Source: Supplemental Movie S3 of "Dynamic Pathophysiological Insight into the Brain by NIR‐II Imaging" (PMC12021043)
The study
The authors made a fluorescent nanoprobe, 4T-BSA (a small organic dye assembled with bovine serum albumin), and use it to image brain blood vessels, blood perfusion and blood-brain barrier leakage in living, anaesthetised C57BL/6 mice modelling neurological disease.

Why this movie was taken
It belongs to the perfusion measurements in the cerebral venous sinus thrombosis (CVST) model. Ferric chloride on filter paper was applied for 5 min through a small cranial window over the middle-posterior superior sagittal sinus; the bone was then replaced and the skin sutured. The head was shaved and imaged from outside. 4T-BSA (35 nM) was injected into the tail vein. Single greyscale panel: brighter means more probe fluorescence (808 nm excitation, 1350 nm long-pass filter). The paper states 1 frame per second and 1000 ms exposure for such series; no clock, scale bar or orientation label is printed.

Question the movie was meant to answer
How does the injected probe's signal develop over time across the head, and does it differ between regions?

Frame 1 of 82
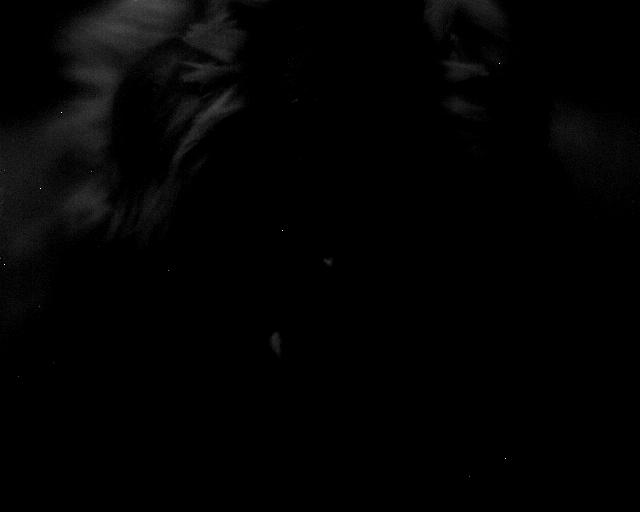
The mouse's brain drains its blood through cortical veins into the superior sagittal sinus, which runs along the midline under the skull and empties at the back into the paired transverse sinuses. At the front it joins the rostral rhinal veins around the olfactory bulbs, a second outlet toward the superficial temporal veins (PMC4466257). Arteries normally fill first, then capillaries, then these sinuses, within a few seconds. Here ferric chloride has injured the sagittal sinus wall, which in other work strips endothelium and triggers platelet adhesion and clotting (PMC4116643). A blocked sinus raises upstream venous pressure, slows capillary flow and pushes blood into collateral veins. 4T-BSA, an albumin-based tracer, should at first stay in the plasma, so its arrival time, rate of rise and plateau in each region will report how much labelled blood gets there, through scalp and skull.

At this moment the cranial vessels carry no detectable probe: the shaved head is black, with no sinus, cortical vein or scalp vessel outlined, so the bolus has probably not yet arrived. The faint streaks flanking the head look like unshaved fur scattering light, and two small dim patches over the scalp may be residue or wound material from the surgery. None of them has a vessel's shape. About four fifths of the field is cut to pure black by the display, so weak signal could be hidden, and the darkness says nothing yet about the clot.

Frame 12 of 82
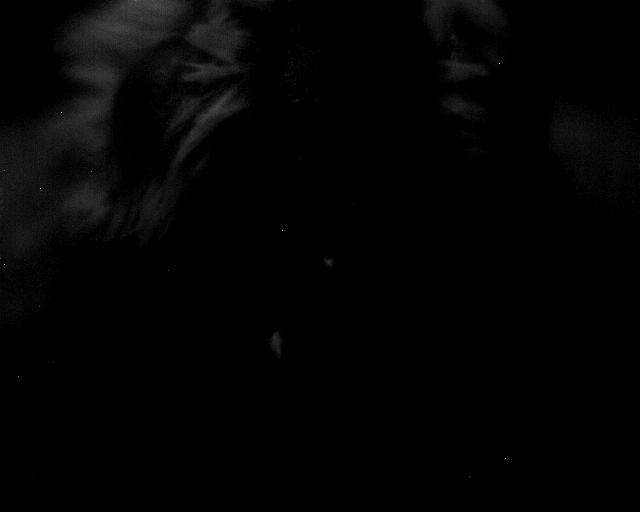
The cerebral vessels still carry no detectable 4T-BSA: no sinus, cortical vein or scalp vessel has emerged above the display's black floor. If the stated rate of one frame per second applies, this baseline has lasted about 11 s. Tail-vein blood in mice usually passes through the heart and lungs and reaches the brain within a few seconds, so the probe was probably injected late in this interval or not yet. A clot in the sagittal sinus could not by itself explain the darkness, because it obstructs outflow while the arteries and scalp can still receive blood.

From about frame 10 the nape grain, the flanking fur, the body edge and the old scalp patches all brighten very slightly together. Probe entering skin across the body could do this, but so could a small change in illumination, since fur and residue have no blood supply of their own. Regional perfusion cannot yet be compared.

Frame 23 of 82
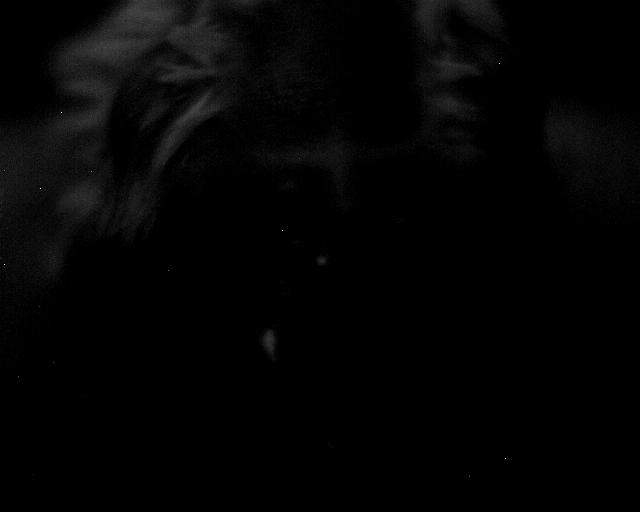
Labelled blood has now reached the head. A faint T emerges over about 4 s at the stated rate (frames 15–19), then holds nearly steady. Its crossbar and short forward stem fit the paired transverse sinuses meeting the back end of the superior sagittal sinus, which would put the neck beyond the crossbar, between the fur tufts. These large veins probably show first because they pool much plasma just under the skull; arterial filling is not resolved.

The stem fades out a short way forward, and one transverse arm is fainter and detected about 3 s later than the other. Neither is specific to a clot. In the authors' stroke movie (S2, arterial occlusion with an open sagittal sinus) the same short T also appears first, because the sinus farther forward is dimmer and crosses the display's black floor later. Some transverse sinus asymmetry is normal in C57 mice (PMC4466257). Most of the head in front remains dark.

Nape tissue brightens along with the T, fitting probe in superficial vessels there. The head shifts sideways and blurs briefly at arrival, perhaps from handling during injection, so small intensity changes need caution.

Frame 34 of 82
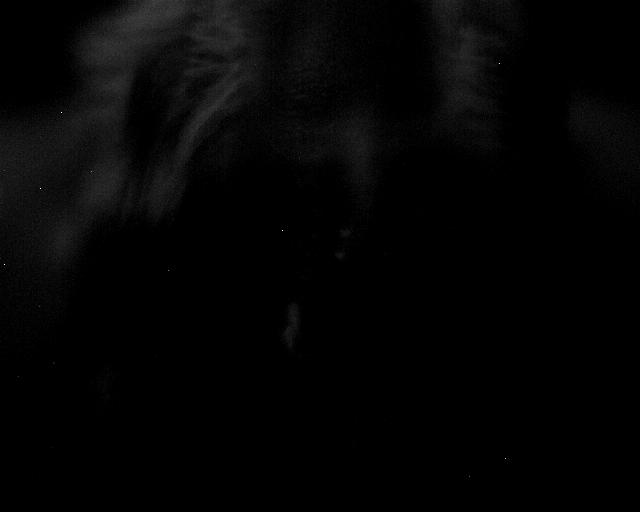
More labelled plasma enters the sinus junction in a second rise. After holding steady to frame 28, the junction gains by about half and the sagittal stem nearly doubles above the display's black floor by frames 30–31, about 2–3 s at the stated rate. The head is still and the old scalp patches barely change, so this is a real increase in probe and not better focus. More probe is probably still being delivered from the tail. The thinner transverse arm can now be followed out to the fur tuft, so it contains probe, although a still image cannot show how fast blood moves through it. A very faint lateral patch appears near the front of the head with the same rise, the first hint of probe there.

The crossbar's near loss at frame 34 is not drainage: the head shifts and the scalp patches double or stretch along the midline, a movement that smears a transverse vessel but spares the lengthwise stem.

The stem still fades at about the same place, some 15 s after arrival. This does not yet favour a clot: in the authors' stroke movie (S2), with an open sagittal sinus, the trunk ahead of the stem also took about 15 s longer to become detectable. The dark front of the head, which arteries should still supply, points the same way, to low sensitivity.

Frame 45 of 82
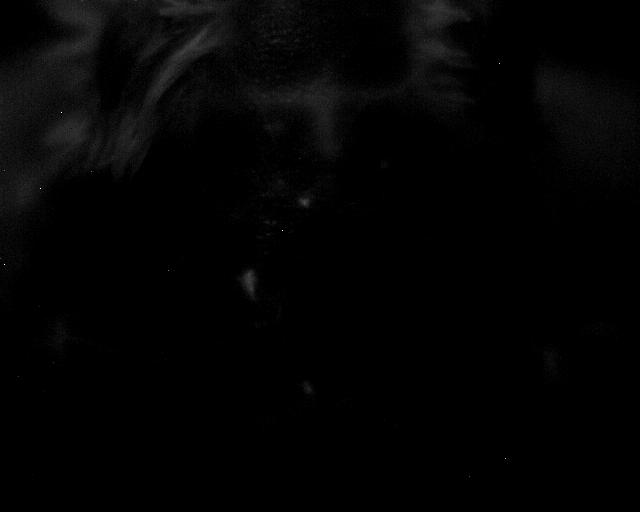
Labelled plasma still fills the sinus junction, and by frame 36 the transverse crossbar is back, which confirms that its near loss at frame 34 was motion blur. The head has slid tailward by about one length of the visible stem and then settles. The T is brighter above the black floor than before the slide, but changed illumination and added probe cannot be separated across it. The stem still fades a short way ahead of the junction, some 25–30 s after arrival at the stated rate. At this sensitivity that would also be expected in an open sinus, whose forward part is dimmer, and the dark cortex on either side shows how much is hidden.

Farther forward, two faint patches lie roughly symmetrically at the sides of the head, with a smaller one near the midline. One lateral patch had already begun to show during the rise before the slide, so movement did not create it, although better lighting may now exaggerate it. The lateral pair probably marks probe in well-perfused tissue around the eyes, which would mean labelled blood reaches the front of the head.

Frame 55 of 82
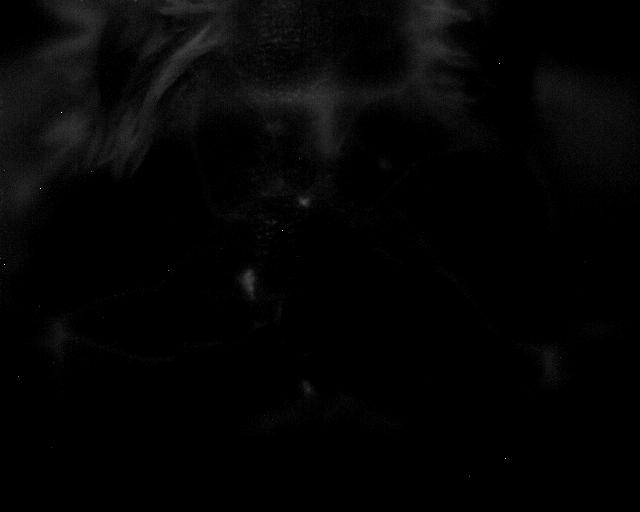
Another rise of labelled plasma now reaches the head. The sinuses hold steady through frame 50, then gain about 40% above the black floor by frame 55, most of it between frames 50 and 52. Thin vessels emerge across the front and sides, while the fur and old scalp patches change little, so stronger illumination is unlikely. This is at least the third step, so probe was probably still entering the circulation.

The regions do not rise quite together. By frame 52 the junction and stem have made about 80% of their gain but the two lateral patches only about 40%, and these go on brightening to frame 55. Blood reaching the face and scalp probably takes a slower path than blood passing through the brain; in another mouse study, dye also peaked earlier over the cerebrum than over muscle outside the skull (PMC3485229).

Thin, branching vessels now join the lateral patches and run toward the midline, supporting probe-filled tissue, probably near the eyes. Their sharpness suggests scalp vessels, though surface brain veins are possible. A blurred arc across the front fits the rostral rhinal veins at the olfactory bulbs (PMC4466257). Labelled blood therefore does reach the front of the head. The midline between stem and arc still shows no trunk, but much of it remains below the display's black floor.

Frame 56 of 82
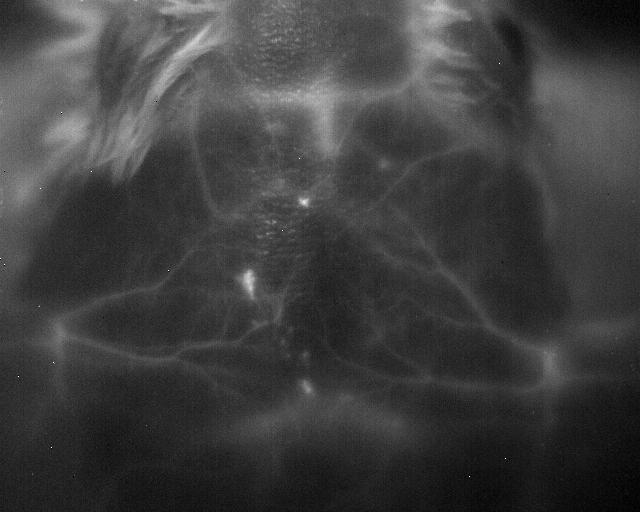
The labelled blood itself did not change here. Between frames 55 and 56 the fur, old scalp patches, background and vessels all shift by one rule, without movement: the display's black level drops and its contrast about doubles. Put on the same scale, the sinuses and lateral patches match before and after. This one-frame jump is therefore not a perfusion step. Vessels visible before it can be compared across it, but anything that was black cannot.

The lower black level shows how far the probe already reaches. Branching vessels run from the two lateral hubs toward the midline, and others link the midscalp to the transverse sinus region. Their sharp outlines suggest scalp vessels, probably of the orbital and temporal supply, although some could be surface brain veins. The blurred frontal arc fits the rostral rhinal confluence near the olfactory bulbs.

The sagittal stem does not simply end. It drops to a fainter column that continues forward for most of another stem length and then disappears into a dark midline wedge, with no trunk from there to the frontal arc. A bright posterior stem that steps down abruptly also occurs in the authors' stroke mouse with an open sinus (S2), so the step itself is not the clot's edge. The missing forward trunk is what differs from that mouse. A clot would explain it, but the bone flap and wound could still hide the sinus. The earlier dark forehead was at least partly a detection limit, so it cannot date regional arrival.

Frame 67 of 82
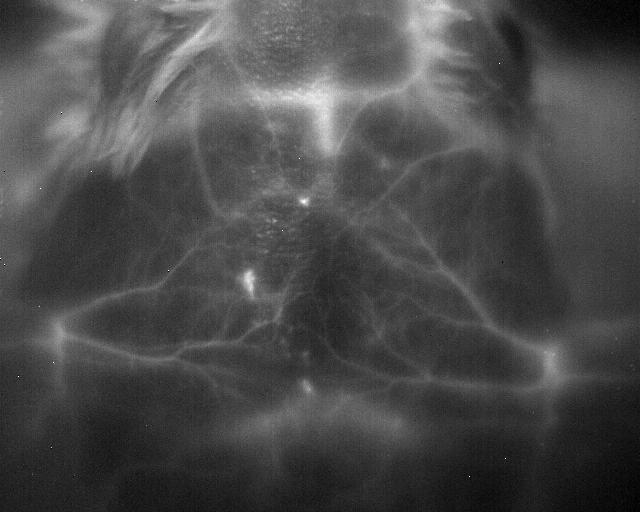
A further rise of labelled plasma enters the head. Signal holds nearly steady through about frame 61, climbs fastest around frame 64 and flattens by frames 66–67, about 5–6 s at the stated rate. The old scalp patches gain only about a tenth, so unlike the jump at frame 56 this is a real rise in probe. Recirculation alone would not produce such steps, so the dose probably went in as portions or a slow push.

The sinuses show the largest visible gain, but in proportion the rise is much the same everywhere: about a third in the sinus junction, stem, frontal arc, lateral hubs and branching vessels, and a quarter in the dark midline wedge. All regions thus follow one shared supply of probe. The frontal arc rises in step with the sinuses, while the lateral hubs again trail slightly, by about 0.3–0.4 s.

The sagittal stem brightens together with the transverse crossbar, so it is not a sealed, stagnant stump: posterior veins or backflow from the junction must still exchange its blood. The fainter column ahead of it brightens too, to the same forward limit. Beyond that the midline gains no more than the tissue beside it, so no trunk is filling visibly there. That fits an obstructed sinus, though overlying bone or wound remains possible.

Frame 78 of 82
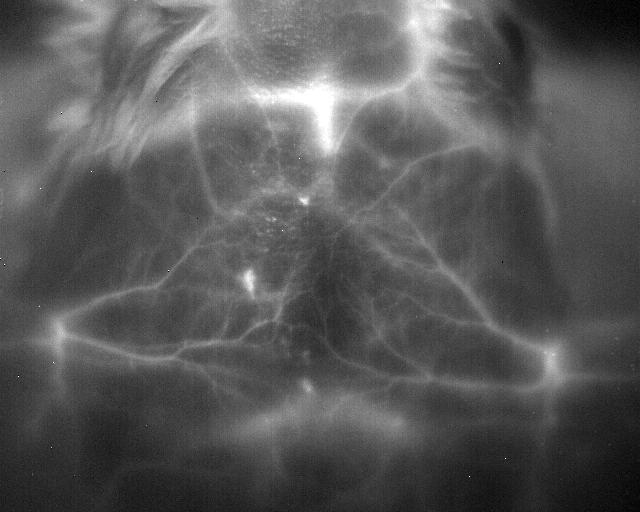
Labelled plasma keeps accumulating in the head in two more steps. A sharp one comes at frame 69: within one frame, about 1 s at the stated rate, the sinuses make about 80% of a gain that is complete by frames 70–71. Signal then stays almost level through frame 76 and climbs again at frames 77–78. The old scalp patches change little, so more probe is probably entering, again suggesting delivery in portions. The frontal arc keeps pace with the sinuses at the frame 69 step, while the lateral hubs reach only about 60% of their gain by then and catch up over the next second or two, repeating their earlier lag. The diffuse glow between vessels rises as well and may be capillary plasma or light scattered from vessels. Leakage out of vessels cannot be separated from these here.

The sagittal stem fills with the junction and still steps down at the same point, where a thin vessel curving from one transverse arm meets or crosses it. This could be a vein exchanging blood with the stem, or merely a scalp vessel above it. The faint column ahead brightens but reaches no farther, and the midline wedge stays darkest. Fine vessels cross that wedge, but if they lie in the scalp, they cannot rule out bone hiding a filled sinus. A clot in this stretch remains favoured, not shown. The junction is now largely at display saturation, so its gain is underestimated.

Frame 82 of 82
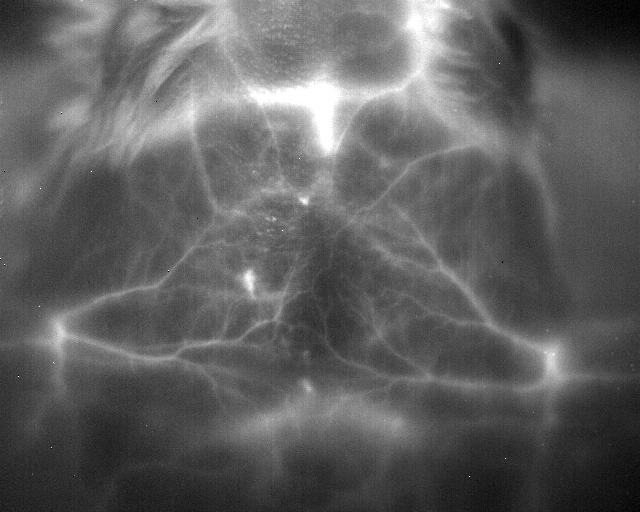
Labelled plasma completes the last rise as the movie ends. The gain that began at frame 77 continues to frame 81 and levels off only in the final frame. The sinus junction is saturated and no longer tells this, but the unsaturated thinner transverse arm, frontal arc and lateral hubs gain about 10% more after frame 78. The apparent widening of the junction is probably glare from a brighter sinus, not dilation. Signal shows no washout, and one level frame is not a plateau, so clearance and final regional levels remain unmeasured.

The sagittal stem keeps the same front end despite this added probe. The faint column ahead of it could be the normally dimmer continuation of the sinus, a narrow residual channel or scattered light, and it still stops where the dark wedge begins. The wedge remains darkest while branching vessels at its sides stay well labelled. Regions therefore do differ, with strong signal in the posterior sinuses and little along the midline ahead. In the authors' stroke mouse (S2) the sagittal sinus shows as an unbroken trunk from the junction to the frontal confluence once the posterior sinuses are this bright. Obstructed sagittal flow would explain its absence here, but that mouse is not a sham or pre-clot recording, so bone and wound shadowing cannot be excluded, and scalp vessels cannot stand in for cortical perfusion.

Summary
Cortical veins drain the mouse brain into the superior sagittal sinus, which normally empties into the transverse sinuses and also joins the rostral rhinal veins at the front (PMC4466257). Ferric chloride injures the sagittal sinus wall and should seed a clot, raising upstream pressure and diverting blood into collaterals. 4T-BSA reports labelled plasma reaching each region. Times assume one frame per second.

The head carried no detectable vascular probe for about 14 s. The transverse sinuses and a short sagittal stem then appeared at 14–18 s (frames 15–19). Probe rose again at 28–30 s (frames 29–31), before the head slid tailward at 32–40 s. Another rise at 50–54 s (frames 51–55) revealed lateral branching vessels and a frontal arc. The whole-field jump at frame 56 was a change of display black level and contrast, not perfusion. Labelled plasma rose again at 61–66 s (frames 62–67), sharply at 68 s (frame 69) and at 76–80 s (frames 77–81), without washout. The bright sagittal stem kept the same front end throughout, followed only by a short, faint column and then a dark midline.

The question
The movie answers this partly. Probe signal rises in at least six steps shared by all regions, and late rises are similar in proportion (about a third at frames 60–67). Regions differ in level and slightly in timing. The posterior sinuses appear first and become brightest, and the midline between the short column and the frontal arc stays darkest (frame 82). Within each resolvable step the lateral hubs trail the sinuses and frontal arc by a fraction of a second (frames 52, 64 and 69). First detection of the forehead vessels (frames 50–55) need not mean later arrival, because the display hid weak signal before frame 56.

In the authors' arterial-stroke movie (S2) the sagittal sinus has the same bright, short posterior stem, but it continues as an unbroken, dimmer trunk to the frontal confluence. The stem's end is therefore not evidence for a clot; the missing trunk ahead is. The pattern fits sagittal sinus obstruction, but one different mouse is not a sham or pre-clot control, and bone and wound could hide a filled sinus. Stepwise delivery, head movement, saturation and scalp vessels also prevent reliable perfusion rates.

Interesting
1. The sagittal stem brightens with the junction, and a faint column ahead of it brightens too, yet nothing fills beyond. Posterior veins or backflow may keep the segment behind a clot supplied. I am moderately confident that its blood exchanges, less so about the route. Laser speckle or two-photon line scans could give flow direction, and histology could locate the clot.

2. The frontal arc rises in step with the sinuses, while the orbital hubs lag. The arc therefore behaves like brain venous outflow, and the hubs more like facial or scalp circulation. Blocked cortical blood might escape forward through the olfactory confluence, a normal mouse outlet. I am fairly confident of the lag, but not that flow has been rerouted, since a similar arc is present in S2. Faster imaging of the same mice before and after clotting, with scalp retracted or by MR venography, would test this.

3. Probe rises in several steps, not as one bolus with recirculation. Portioned injection is most likely, but changing cardiac output or venous return could contribute. I am fairly sure of the steps, not their cause. A logged pump injection, with heart rate and signal in a distant vessel recorded, would separate these.

